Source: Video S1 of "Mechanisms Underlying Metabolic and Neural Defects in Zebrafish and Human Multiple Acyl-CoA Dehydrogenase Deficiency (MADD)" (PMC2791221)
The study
MADD is an inherited human disorder of mitochondrial metabolism, caused by mutations in electron transfer flavoprotein (ETF) or its dehydrogenase (ETFDH). The authors study a zebrafish mutant, xavier (xav), alongside fibroblasts from a MADD patient, and ask how metabolism relates to the development and function of the nervous system.

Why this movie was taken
It is the wild type reference for a pair of recordings of embryo movement; the other recording shows xav mutants. Here a group of wild type embryos at 48 hours post-fertilization is filmed with high-speed video microscopy. The view is a single greyscale panel with several whole embryos, dark on a pale background; no fluorescent marker is mentioned. No drug or injection is mentioned for these embryos. The frame rate, scale and total duration are not given, no clock is printed in the frames shown, and about half of the 800 frames in the file are repeats. The caption does not say whether or when embryos are touched or otherwise stimulated.

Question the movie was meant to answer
How much do wild type embryos move at this age, and what form do any movements take?

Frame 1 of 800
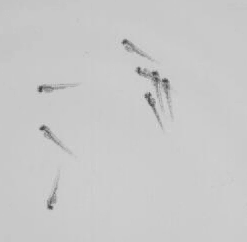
These eight wild type embryos carry a young but working swimming system, and in this frame it appears to be at rest. Every fully visible trunk and tail is straight or nearly so, with no deep bend; four embryos lie close together, one partly hidden behind a neighbour. A single frame cannot exclude a slow or very small movement. Each body shows dark, pigmented eyes and head, a yolk under the front of the trunk, and a tapering tail, and several rest on their sides, as expected before the swim bladder inflates.

From other work, touch at this age excites Rohon-Beard neurons in the trunk and tail or trigeminal neurons in the head. Hindbrain reticulospinal cells, including the Mauthner cell, and spinal interneurons then drive motor neurons. Acetylcholine released onto fast muscle bends one side while crossed glycinergic inhibition silences the other, and alternation produces swimming. By two days the spontaneous coiling of the first day has largely faded, so long quiet periods broken by brief bouts are normal.

The recording sets the wild type baseline for xav mutants. Losing ETF or ETFDH function blocks electron transfer from fatty acid and some amino acid oxidation into the respiratory chain, which could impair neurons, glia or muscle.

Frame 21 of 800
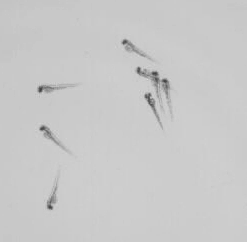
The embryos stay at rest: all eight keep their positions and headings, and no visible trunk or tail bends by more than the frame-to-frame flicker. The tail of the partly hidden embryo cannot be judged. This supports the earlier reading of rest, since a swimming or coiling embryo would have changed its body shape or position across these frames.

The motor neurons are probably not firing in the coordinated bursts that bend the body, leaving the trunk muscle relaxed on both sides. Even embryos lying very close to their neighbours stay still, so whatever contact they have is not setting off an escape here. Steady contact is a weak trigger compared with a sudden touch, because touch-sensing neurons generally respond best to change.

With the frame rate unknown and many frames repeated, the pause may be very brief, so it gives no bout rate and does not show whether these embryos can respond.

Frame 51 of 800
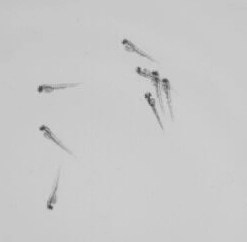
The embryos remain at rest, with none swimming, turning or holding a bend: each visible head, yolk and tail keeps its place and heading, and the slight differences in the uppermost embryo's outline are no larger than image flicker. A swim bout would probably have left an embryo displaced or turned, so none seems to have occurred, although a tiny twitch that returned to the same posture could be missed.

The shared stillness fits swimming circuits that are inactive until something triggers them, rather than circuits that drive the trunk muscle continuously. It does not mean the tissue is inactive: the heart should be beating at this age, and neurons may fire below the level that moves the body, but neither can be resolved here. For comparison with xav, quiet wild type embryos show that stillness alone is not evidence of a motor defect; what matters is whether and how they move later.

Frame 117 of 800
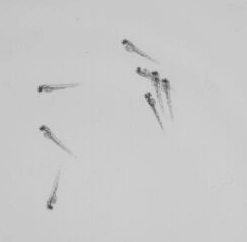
The embryos are still resting, and no swim bout or coil shows over this longer stretch. Every visible head, yolk and tail keeps its place and heading, and the small changes in how sharp the uppermost embryo's yolk and trunk look are image flicker, not muscle contraction. A very brief twitch that returned to the same posture could still have been missed.

The embryos also hold their differing postures, some on their sides and one with both eyes showing, without visible righting or correction. From other work, active balance develops mainly over the following days, as vestibular reflexes mature and the swim bladder inflates. At this age an embryo can probably lie passively on the bottom with little muscle work, so rest needs no ongoing swimming drive. The longer quiet period strengthens the earlier reading of intermittent movement, but it does not yet test how these embryos respond.

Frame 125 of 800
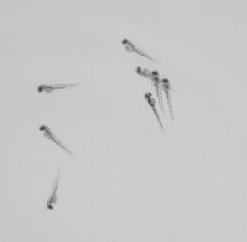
The embryos remain at rest, with no sign that the spinal circuits have recruited trunk muscle into a coil or swim bout. All the visible heads keep their places and headings. The uppermost embryo's yolk and trunk look slightly redrawn, but its head stays put and similar faint changes appear in other embryos at the same time, which fits image compression better than contraction in one animal.

A bout starting here would probably show first as a clear bend to one side, as motor neurons on that side fired together, and no embryo shows one. This short interval adds little to the earlier reading of quiet between bouts, and it still says nothing about how readily these wild type embryos respond.

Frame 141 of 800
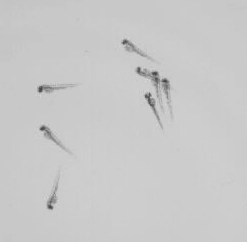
The embryos remain at rest, and nothing shows that any spinal circuit has driven its trunk muscle into a bend. All the visible heads, yolks and tails keep their places and headings throughout. The uppermost embryo's yolk again looks blurred, but its head and tail axis hold still, so this is compression rather than contraction.

No embryo is visibly touched here, so the stillness describes unstimulated behaviour and is not a failed response. The group also shows no shared startle, which suggests that no strong vibration or water movement reached them, although hearing and balance pathways are still maturing at this age and a weak stimulus could go unanswered. The interval simply extends the quiet wild type baseline.

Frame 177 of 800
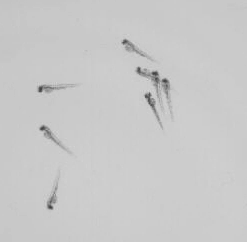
The embryos remain at rest, and none shows a coil, turn or swim bout: every visible head keeps its place and heading, and no visible trunk or tail bends beyond flicker. The uppermost embryo's yolk and trunk edges sharpen slightly while its body axis stays fixed, so this gives no evidence of muscle contraction.

Rest also limits what the recording can say about metabolism. At this age the yolk still supplies the embryo with lipid and amino acids, and wild type mitochondria can pass electrons from their oxidation through ETF and ETFDH to the respiratory chain. Resting trunk muscle probably needs far less ATP than swimming muscle, so a still embryo does not reveal how well that supply supports repeated contraction or neural firing. The quiet baseline simply lengthens, and the embryos' capacity to move remains untested.

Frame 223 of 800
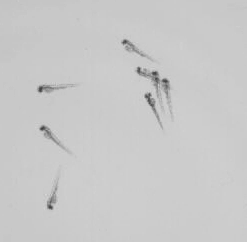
The embryos remain at rest, with no coil, turn or swim bout: every visible head keeps its place and heading, and each trunk and tail that can be followed stays on the same line. The uppermost embryo's yolk outline shifts slightly, but its body axis does not, so this is compression rather than muscle contraction.

Each embryo has its own spinal and hindbrain circuits, so the group gives eight largely independent chances to see a spontaneous bout. None appears here, which suggests that such bouts are infrequent compared with this stretch of filming, although the unknown frame rate prevents turning that into a rate. If the early coiling drive were still strong, at least one embryo would probably have bent by now, provided the stretch is long enough. The wild type baseline is still one of quiet, with the embryos' ability to respond untested.

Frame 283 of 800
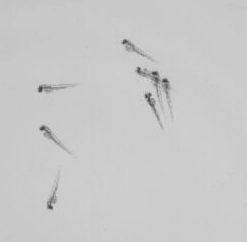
The embryos remain at rest, with no coil, turn or swim bout: every visible head keeps its place and heading through the interval, and each tail that can be followed stays on its line. The uppermost embryo's yolk and trunk look sharper, but its body axis is unchanged, so this is compression rather than contraction.

No chorion surrounds any embryo, and the bodies lie extended rather than curled inside a shell, so they have either hatched or been dechorionated. At least the well-separated embryos therefore have open water in which to bend and swim, and their stillness probably reflects a lack of motor drive rather than confinement. From other work, wild type embryos of this age can swim away when touched, but nothing here has tested that. The interval otherwise only extends the quiet baseline.

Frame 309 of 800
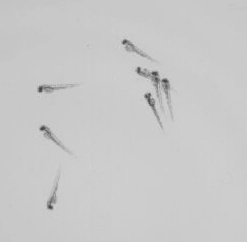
The embryos remain at rest, with no coil, turn or swim bout: every visible head keeps its place and heading, and the tails that can be followed hold their lines. The uppermost embryo's yolk and trunk blur again while its body axis stays fixed, which is compression rather than contraction.

Steady illumination is also not driving visible movement. From other work, the hindbrain light response that makes younger embryos thrash to a bright flash has largely faded by this age, and visually driven startles generally appear about a day later. At 48 hours, touch is therefore probably a much stronger route into the swimming circuit than light, and no embryo is visibly touched here. The interval extends the quiet wild type baseline without testing their ability to respond.

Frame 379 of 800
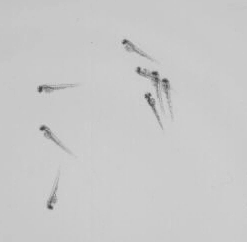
The embryos remain at rest, with no coil, turn or swim bout: every visible head keeps its place and heading, and the visible tails hold their lines. Changes in the uppermost embryo's yolk and trunk detail come and go while its axis stays fixed, so they are compression rather than contraction.

A suspended speck drifts slightly near the uppermost embryo, so the water is probably moving gently, yet no embryo turns into the flow or swims. From other work, the lateral line that senses water movement is only just being laid down at 48 hours. Its first hair cells are immature, and steady swimming against a current develops over the following days. Such weak flow is therefore probably below what can recruit the swimming circuits. The drift also suggests that real time is passing, which makes the quiet wild type baseline more convincing, but touch responsiveness remains untested.

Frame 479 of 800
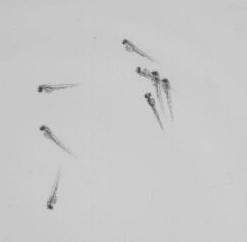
The embryos remain at rest, with no coil, turn or swim bout: every visible head keeps its place and heading, and the tails that can be followed hold their lines. Changes in the uppermost embryo's yolk and trunk detail again leave its axis fixed, so they are not contraction.

The speck near that embryo keeps drifting slowly, by a small fraction of a body length, while no embryo is carried along. The embryos are therefore probably resting on the dish floor, as expected for animals that are denser than water before the swim bladder inflates, and they need no swimming to hold position. The continuing drift also confirms that the film is advancing despite its repeated frames, so the stillness is real behaviour. The quiet wild type baseline lengthens, but their response to touch remains untested.

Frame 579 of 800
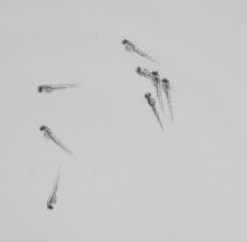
The embryos remain at rest, with no coil, turn or swim bout: every visible head keeps its place and heading, and the tails that can be followed hold their lines. The uppermost embryo's yolk and trunk detail changes again while its axis stays fixed, which is compression rather than contraction.

This longer quiet stretch also gives a reference for excitability. From other work, zebrafish that lack normal glycinergic inhibition contract both sides of the trunk together when stimulated, and convulsant drugs provoke repeated, uncontrolled bouts. No wild type embryo here shows spontaneous thrashing, shortening or a held bend, so excitation and inhibition in its motor circuits are probably balanced well enough to stay quiet between bouts. Rest alone cannot prove this, because a weak or silent circuit would look the same. Only evoked or spontaneous movement would separate a ready circuit from an unresponsive one, and none has appeared so far.

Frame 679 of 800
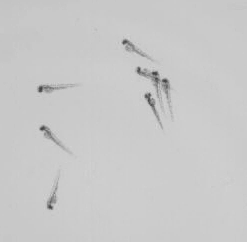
The embryos remain at rest, with no coil, turn or swim bout: every visible head keeps its place and heading, and the tails that can be followed hold their lines. Small changes in the uppermost embryo's head and yolk detail are compression, since its axis stays fixed. The nearby speck drifts on slowly, so time is still passing while the motor circuits stay quiet.

With most of the film now past, the wild type answer so far is very little spontaneous movement. That baseline shapes the comparison with xav. Against animals that hardly move, extra twitching or repeated bouts in mutants would stand out and would suggest overactive or poorly inhibited circuits. Reduced movement would be hard to detect without a stimulus, because weak muscle, failing neurons and normal rest would all look alike. The capacity of these embryos to swim remains untested.

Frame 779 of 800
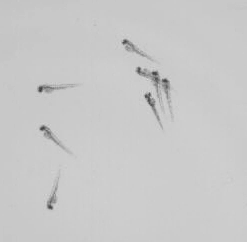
The embryos remain at rest almost to the end of the film, with no coil, turn or swim bout: every visible head keeps its place and heading, and the tails that can be followed hold their lines, while the speck near the uppermost embryo drifts a little further.

This near-complete record of quiet fits a change in what drives the motor circuit. From other work, first-day coiling comes from spinal neurons coupled by gap junctions that fire periodically without input. By 48 hours, swimming relies mainly on glutamatergic synapses, usually triggered by sensory or descending signals. With no visible trigger here, the motor neurons probably stay below the level that bends the trunk.

For these wild type embryos, the sampled frames show no clear spontaneous movement, although a tiny, fully reversed twitch could be missed. Their form of swimming and their response to touch remain untested.

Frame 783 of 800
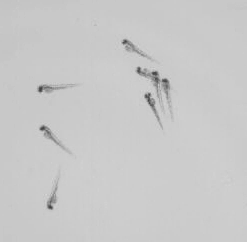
The embryos remain at rest over these few frames, with no coil, turn or swim bout: every visible head keeps its place and heading, and the tails that can be followed hold their lines. The uppermost embryo's yolk looks patchier and its trunk edge softer, but its head and body axis stay fixed, so this is compression rather than yolk movement or muscle contraction.

The interval is too short to add much to the quiet baseline. It does show that no embryo has begun the one-sided bend that would probably open a bout, so the trunk muscles still appear to lack coordinated motor drive this close to the end. Whether these wild type embryos would swim if touched remains untested.

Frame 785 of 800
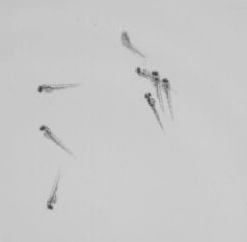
The uppermost embryo launches abruptly into movement, the first clear motor event in these wild type animals. Within a single frame step its head swings about 35 degrees to a new heading and its trunk bends behind the yolk, while the rear trunk still lies close to its resting line. Head and yolk smear together because the body moves during the exposure, unlike the earlier flicker. The visible tail ends nearer the head, partly from forward travel and probably partly because its thin tip is whipping too fast to register.

Motor neurons on one side have probably fired nearly together, contracting that side's fast muscle while crossed glycinergic inhibition holds the other side relaxed. The body's dark mass has already advanced by about a seventh of a body length, which fits a swim or escape start better than a coil in place. The embryo probably also rolls off its side.

The partly hidden embryo nearest the swimmer's tail shifts at the same moment, by about 1% of a body length and away from that tail, and the embryo overlapping it shifts less. Water or the tail itself probably pushed them, although a small twitch, or a nudge passing the other way, cannot be excluded because both begin in the same image. The other five stay still and no probe is visible, so a dish-wide vibration is unlikely. From other work, spontaneous swimming is only emerging at 2-3 days (PMC8492062), so this bout may be spontaneous or follow an unseen local stimulus. The circuit in this embryo, at least, was ready rather than silent.

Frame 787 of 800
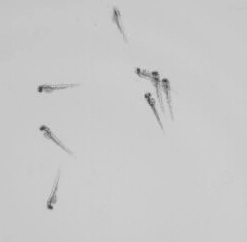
The uppermost embryo is now swimming: it has shot headfirst by roughly 0.6 of a body length, and the earlier bend behind its yolk has largely straightened. This supports a swim over a coil, because a coil would have bent the body and relaxed it with little net travel.

The thrust probably comes from spinal circuits alternating contraction between left and right fast muscle, with commissural glycinergic inhibition keeping the sides out of phase. The faint, smeared tail end suggests it is still beating, although single beats are not resolved. From other work, swimming beats reach about 30 per second by 36 hours (PMC4925712), but with the frame rate unknown the beats between images cannot be counted. The heading stays close to that of the launch, so the sideways forces on the two sides appear roughly balanced.

The nearest, partly hidden embryo is now displaced furthest, by about 2% of a body length and away from where the swimmer's tail lay. Its head moves more than its trunk, as if the body pivots where it lies against its neighbour. The shift is small, involves no coil or swim, and weakens in the embryo behind it, so this is probably a passive push by the wake or tail; a weak twitch would be hard to tell apart. The other embryos hold their places, so the swim has not visibly triggered theirs. What started it remains unseen.

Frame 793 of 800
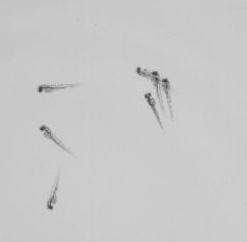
The swimming embryo keeps up its propulsion and leaves the field headfirst within one frame step of its last sighting, covering at least about another body length. That is farther than it travelled in the preceding step, so its motor circuit was probably still driving strong tail beats rather than letting it glide to a stop. It does not return in this interval, and the length and end of its bout go unseen.

From other work, brief bursts of fast muscle draw largely on stored ATP and phosphocreatine, with oxidative metabolism restoring them afterwards. This one dash therefore shows working excitation and contraction, but probably tests little of the ETF-dependent supply that xav lacks; repeated bouts would test it better.

The partly hidden neighbour, displaced as the swimmer launched, drifts most of the way back toward its old position over these frames without any bend. That smooth return fits a body rocked by the wake and settling again better than a bout of its own. The other six do not visibly move, so any water disturbance was too weak to recruit their swimming circuits. For wild type, the pattern so far is long rest broken by one sudden, directed swim.

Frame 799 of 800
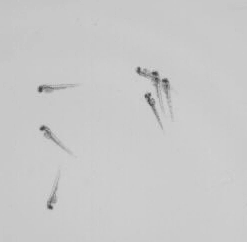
The seven embryos left in view show no swim or coil to the end of the film. The partly hidden one, nudged as its neighbour launched, completes its slow return to its old position, and the other six hold their place and heading. The swimmer does not return, so neither the end of its bout nor its recovery is seen. Even the nudged embryo does not go on to swim during this short interval, which fits motor circuits that each embryo switches on separately and a push too weak to trigger an escape.

For wild type embryos at 48 hours, the film shows long rest and one clear swim: a single embryo of eight bent, then swam headfirst out of view. Rest here therefore does not mean paralysis, at least in that embryo, whose neurons and fast muscle could produce strong, directed thrust. Frequent twitching or repeated bouts in xav would depart from this baseline and could point to excess excitation or weak inhibition. One bout cannot give a reliable rate, and touch responses and endurance remain untested.

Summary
A two-day zebrafish embryo swims in bouts. From other work, its spinal and hindbrain circuits stay mostly quiet until sensory, descending or occasional spontaneous activity recruits motor neurons. Left and right fast muscle then contract alternately, with crossed glycinergic inhibition keeping the sides out of phase.

The eight wild type embryos matched the resting state from frame 1 to about frame 783. No embryo coiled, turned or swam, although a speck drifting near the uppermost embryo showed that time was passing. By frame 785 that embryo had swung its head about 35 degrees, bent its trunk and begun to advance. By frame 787 it had straightened and shot headfirst by about 0.6 of a body length, and by frame 789 it had left the field. The nearest, partly hidden embryo shifted by up to about 2% of a body length as the swimmer launched, then settled back by frame 799; the embryo overlapping it moved less. This was probably a passive push. The rest stayed still. Alternating muscle drive probably powered the dash, but single tail beats were not resolved. Real durations are unknown, so the bout cannot be timed in seconds.

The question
The movie answers the question partly. Wild type embryos at this age moved little here: only one of eight swam, and frames 1 to 783 show rest. The form of that movement is fairly clear in frames 785–789: an abrupt bend, then a fast, directed headfirst swim, with no thrashing or repeated coiling. Its tail-beat pattern, end and recovery went unseen. One bout, an unknown frame rate and many repeated frames give no reliable movement rate, and very small twitches could be missed. No touch by a probe is visible, so touch responses are untested. The movie alone says nothing about xav.

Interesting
1. One embryo launched without a visible trigger. This could be a spontaneous bout, which is only emerging at 2–3 days in other work (PMC8492062), or a response to an unseen local stimulus, including a nudge from the neighbour that shifted in the same image. I am sure that only one swam, but unsure why. Longer, faster filming of isolated embryos, with and without a measured touch, would separate these.

2. The launch displaced the nearest neighbour slightly, yet that embryo did not swim. Mechanosensory systems may be too immature at this age, or the push too weak. The displacement and the lack of a swim are clear; that the push was passive is probable, and why it failed to trigger an escape is a guess. Calibrated water pulses across ages, with and without hair cell ablation, would test this.

3. Four embryos lay clustered, some overlapping or nearly touching, without visible escape. Their touch neurons may adapt to steady contact, or the bodies may not truly touch. I am moderately sure of the closeness, but not of contact. Side-view imaging would show contact, and calcium imaging of Rohon-Beard neurons during sustained versus sudden touch would test adaptation.

